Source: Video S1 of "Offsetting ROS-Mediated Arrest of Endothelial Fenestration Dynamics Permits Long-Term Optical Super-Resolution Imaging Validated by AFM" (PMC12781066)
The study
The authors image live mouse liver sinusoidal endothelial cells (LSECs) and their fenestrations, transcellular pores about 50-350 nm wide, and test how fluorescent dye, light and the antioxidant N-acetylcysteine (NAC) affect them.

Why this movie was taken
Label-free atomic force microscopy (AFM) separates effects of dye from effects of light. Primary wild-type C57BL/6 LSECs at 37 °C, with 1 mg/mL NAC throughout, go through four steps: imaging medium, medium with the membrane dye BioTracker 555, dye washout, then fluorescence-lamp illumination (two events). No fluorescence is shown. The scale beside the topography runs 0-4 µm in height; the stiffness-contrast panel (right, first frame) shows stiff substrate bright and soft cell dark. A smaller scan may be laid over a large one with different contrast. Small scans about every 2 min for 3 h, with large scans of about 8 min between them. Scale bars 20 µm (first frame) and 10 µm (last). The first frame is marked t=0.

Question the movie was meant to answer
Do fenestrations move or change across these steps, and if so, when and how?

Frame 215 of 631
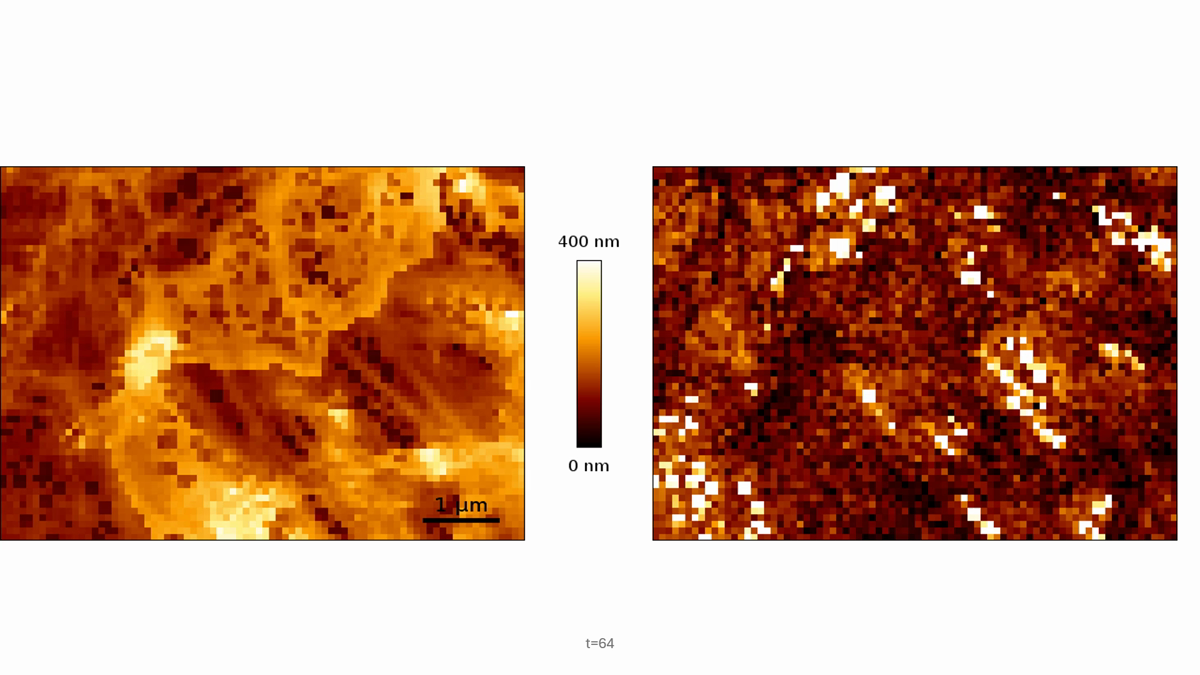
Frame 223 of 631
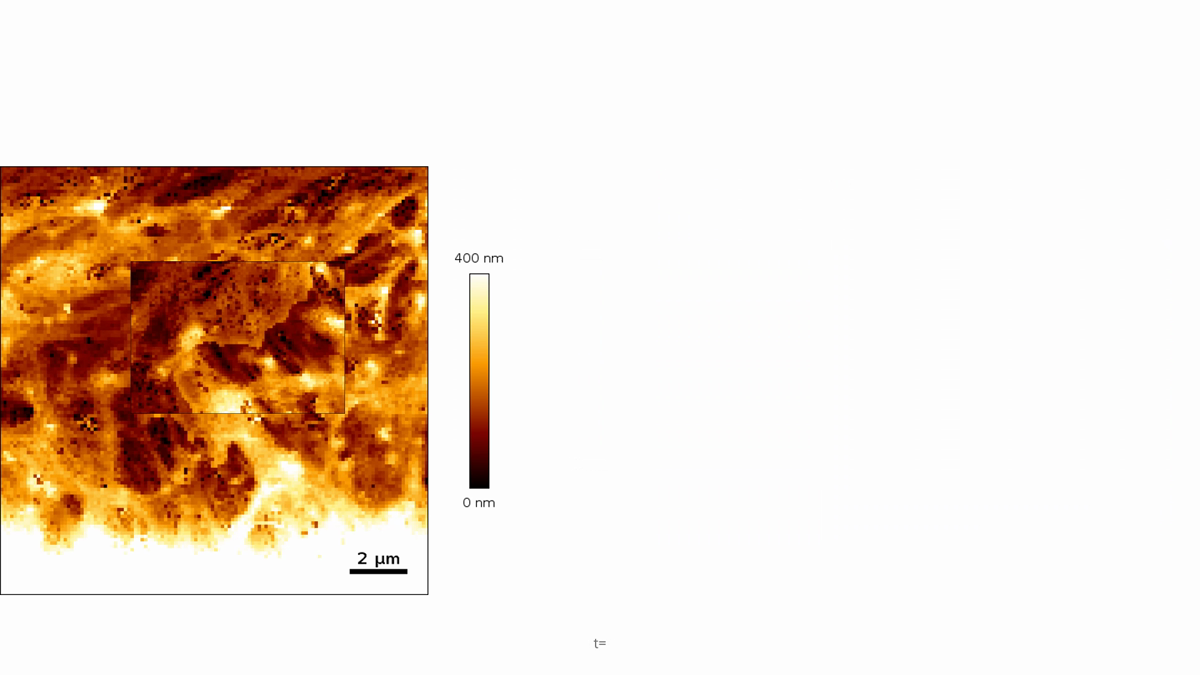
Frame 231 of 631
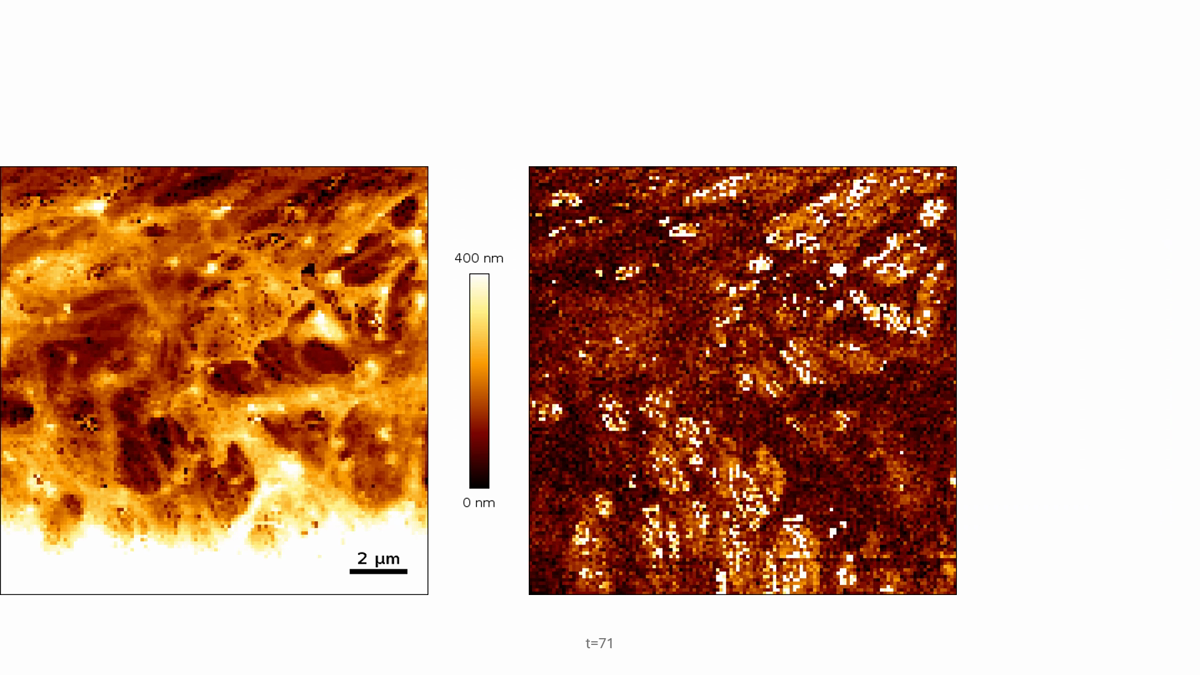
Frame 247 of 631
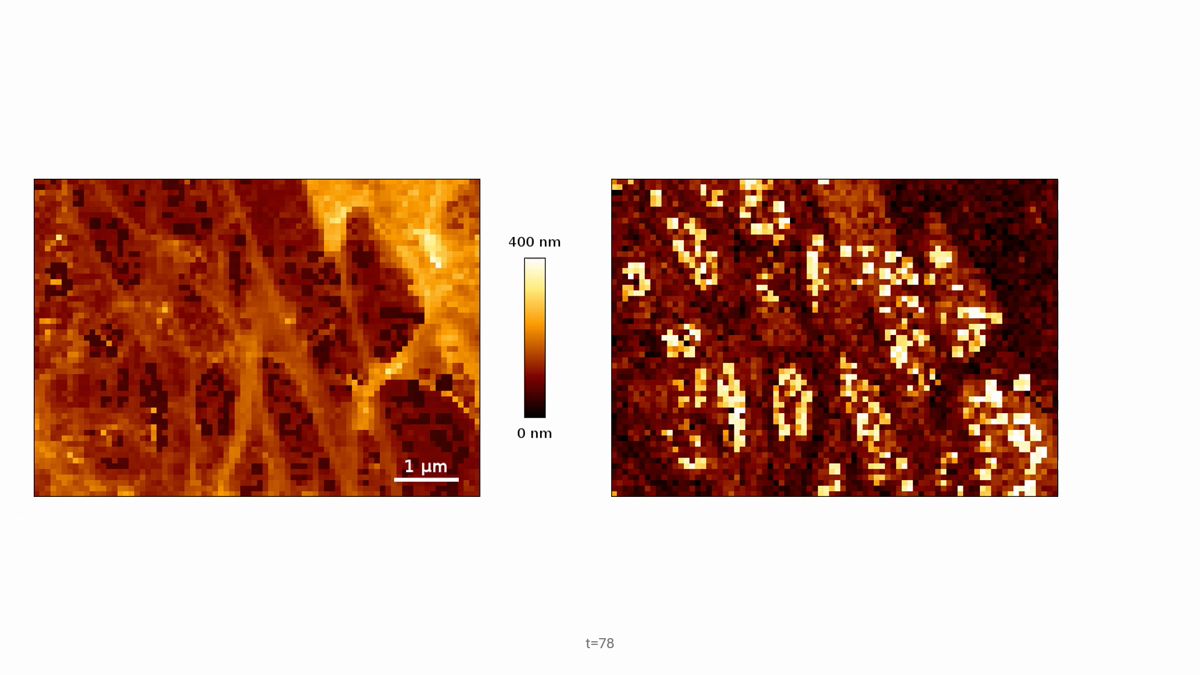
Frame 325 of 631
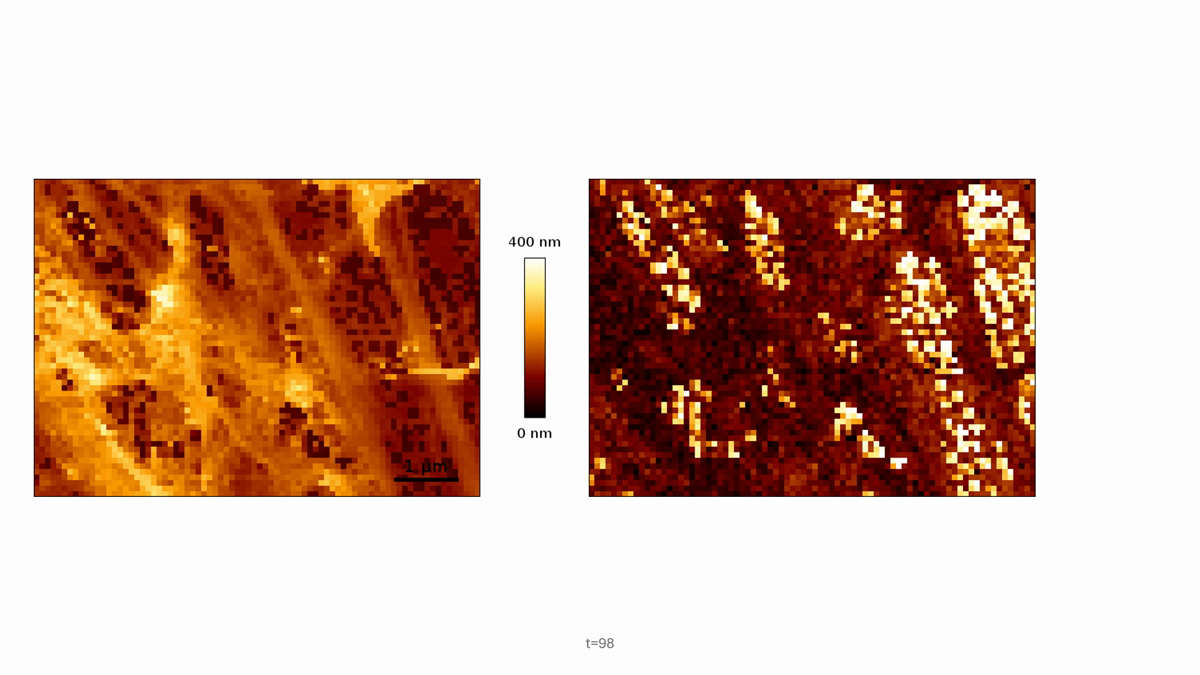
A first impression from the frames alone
Cytoplasm thins first and is then perforated, giving a possible birth sequence for a sieve plate. Seen: the low plate widens and lengthens against the thick edge. At t=81-84 part of it is low and only moderately stiff, with few fully stiff points, and by t=87 stiff points fill much of its length. Inference: a thin, unperforated sheet may form first and pores may open in it minutes later, as two separable steps. It also suggests that moderate stiffness marks a pre-perforated state. Most AFM descriptions follow single pores and not this order within a plate. The change precedes the first illumination. Pores too narrow for the tip at t=81-84 could mimic an unperforated sheet.

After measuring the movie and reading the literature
One growing pore patch with a poreless tip
In one living liver blood-vessel cell, one thin patch that already had pores doubled in size over about nine minutes while its tip stayed free of visible pores, and the tip later gained pores in a way that fits the existing cluster sliding into it, so a two-step birth of such patches is not shown.

The tests this claim most needs, finer pixels or electron microscopy at the intermediate stage, cannot be run on the movie, and the order was not tested in the three other movies. What follows concerns one plate in one movie, followed in nine scans.

The claim was that a stretch of liver endothelial cell first thins into an unbroken sheet and is perforated minutes later. Part of the description is right: the plate doubles in area and its tip is low, moderately stiff and without detected pores. Part is wrong: the plate carries pores in all nine scans, covering 18-29% of it, with a dip only at t=81. The tip fills at t=88-93, after the named frames.

Four tests bear on the interpretation. Newly thinned points gain pores with time, but not once distance from the plate edge is fixed (age coefficient -0.02, depth +0.55). A moving plate with a pore-poor rim gives the same apparent lag. Stiffness does not predict which points near a pore open next. When the tip fills, the pore pattern best matches the existing group sliding 2-3 points per interval towards the tip while the thick spur does not follow (3 of 3 intervals). Pore-group migration is known. The fourth test was mixed: the poreless collar is stiffer than the sheet between pores by 17-21 units in four scans, similar in two and softer in three; both far exceed thick cytoplasm.

Other results also go against my reading. Pore points rise from 51 to 132, which sliding cannot supply; the pore field encloses a larger share of the plate later (0.33-0.42, then 0.44-0.54). Across all scans stiffer patches become perforated more often (0.047 to 0.119), though that count mixes movement with opening. Unsmoothed pore maps match weakly.

What remains is small. The tip held no pore points in seven of seven scans where 2-8.5 were expected, but its boundary was chosen after seeing the pores, and moving it by one row admits four pore points at t=87. Tiny or closed pores are not excluded. Whether pores opened in the tip or moved in is untested at single-pore level, and the cause is inferred.

The paper shows the plate in Fig 4A but reports only pore movement; Fig S11 was read by caption only. Widening plates with moving pore-forming centres were reported in 2017, and low height as a precondition is an existing hypothesis. I score this as an ordinary plate expansion.

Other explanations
1. Thin first, then perforated by NEW pores. For: tip poreless in 7 of 7 scans then filled; a neighbouring tip likewise 0 in 7 of 7 scans, then 5 and 15; total pore points rise; collar stiffer than inter-pore sheet in 4 of 9 scans just before filling; stiffer patches are perforated more often. Against: plate perforated from the first scan; no age effect at fixed depth; pore field slides into the tip; the neighbour tip is not a clean thin sheet later (stiffness 78-107, height 129-174 nm from t=79). About 20% for the tip, under 5% for the whole plate.
2. Unresolved pores in the tip. Points are about 89 nm apart, nominal tip radius 25 nm. Usual-size open pores should give some hits; none above 230 in rows <10, but 1-7 points exceed 180 in four scans, so very small or partly closed pores are possible. About 10%.
3. Tip shadow by the step: about 125 nm high, so under 1 point of shadow (inference) against a tip zone up to 5 points deep. Under 5%.
4. Probe change or drift: pores elsewhere in the same scan lines persist (46-81 points in the first eight scans); pore fraction outside the plate is 0.10-0.13; whole-field shift at most 1 point per scan to t=88 and 1.5 at t=93. Under 5%; the t=81 dip may be sampling.

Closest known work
Nearest: PMC5554186 (opened by passages): live LSEC AFM in the same mode; existing sieve plates widen and a new plate appears after cytochalasin B, with a fenestrae-forming centre moving in the direction of expansion; new plates also form in untreated cells. Differs: no thin-then-pore order scored. Left as new: only the timing of one poreless tip beside an active pore field.
PMC7311612 (opened by passages): fenestrae migrate within and independently of plates, groups merge, new ones form continually. Same: pore groups moving. Differs: no poreless front measured.
PMC8473804 (opened by passages): spectrin-actin hypothesis, fenestrations open only below 300-400 nm cell height and decreased height lets new rings form. Same: thinning as precondition. Differs: hypothesis, not a timed observation.
PMC7349347 (opened by passages): bEND5 fenestrae form where membranes are as little as 40 nm apart; without fodrin the attenuated plate is typically missing. Differs: a different cell line, diaphragmed pores, no live order.

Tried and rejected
Occupancy against age since thinning looked like maturation but was explained by depth. Of 241 gained points, 31 were pore at once, 94 later and 116 never by t=88. The first segmentation leaked at t=87 and was replaced. The movie-wide transition count over 45 entries is background only: one-step forward and reverse are similar for the stiffest patches (269/276; 938/839), but two-step forward exceeds reverse there (524/403). S2/S3 brightness is display-scaled and one S3 frame failed.

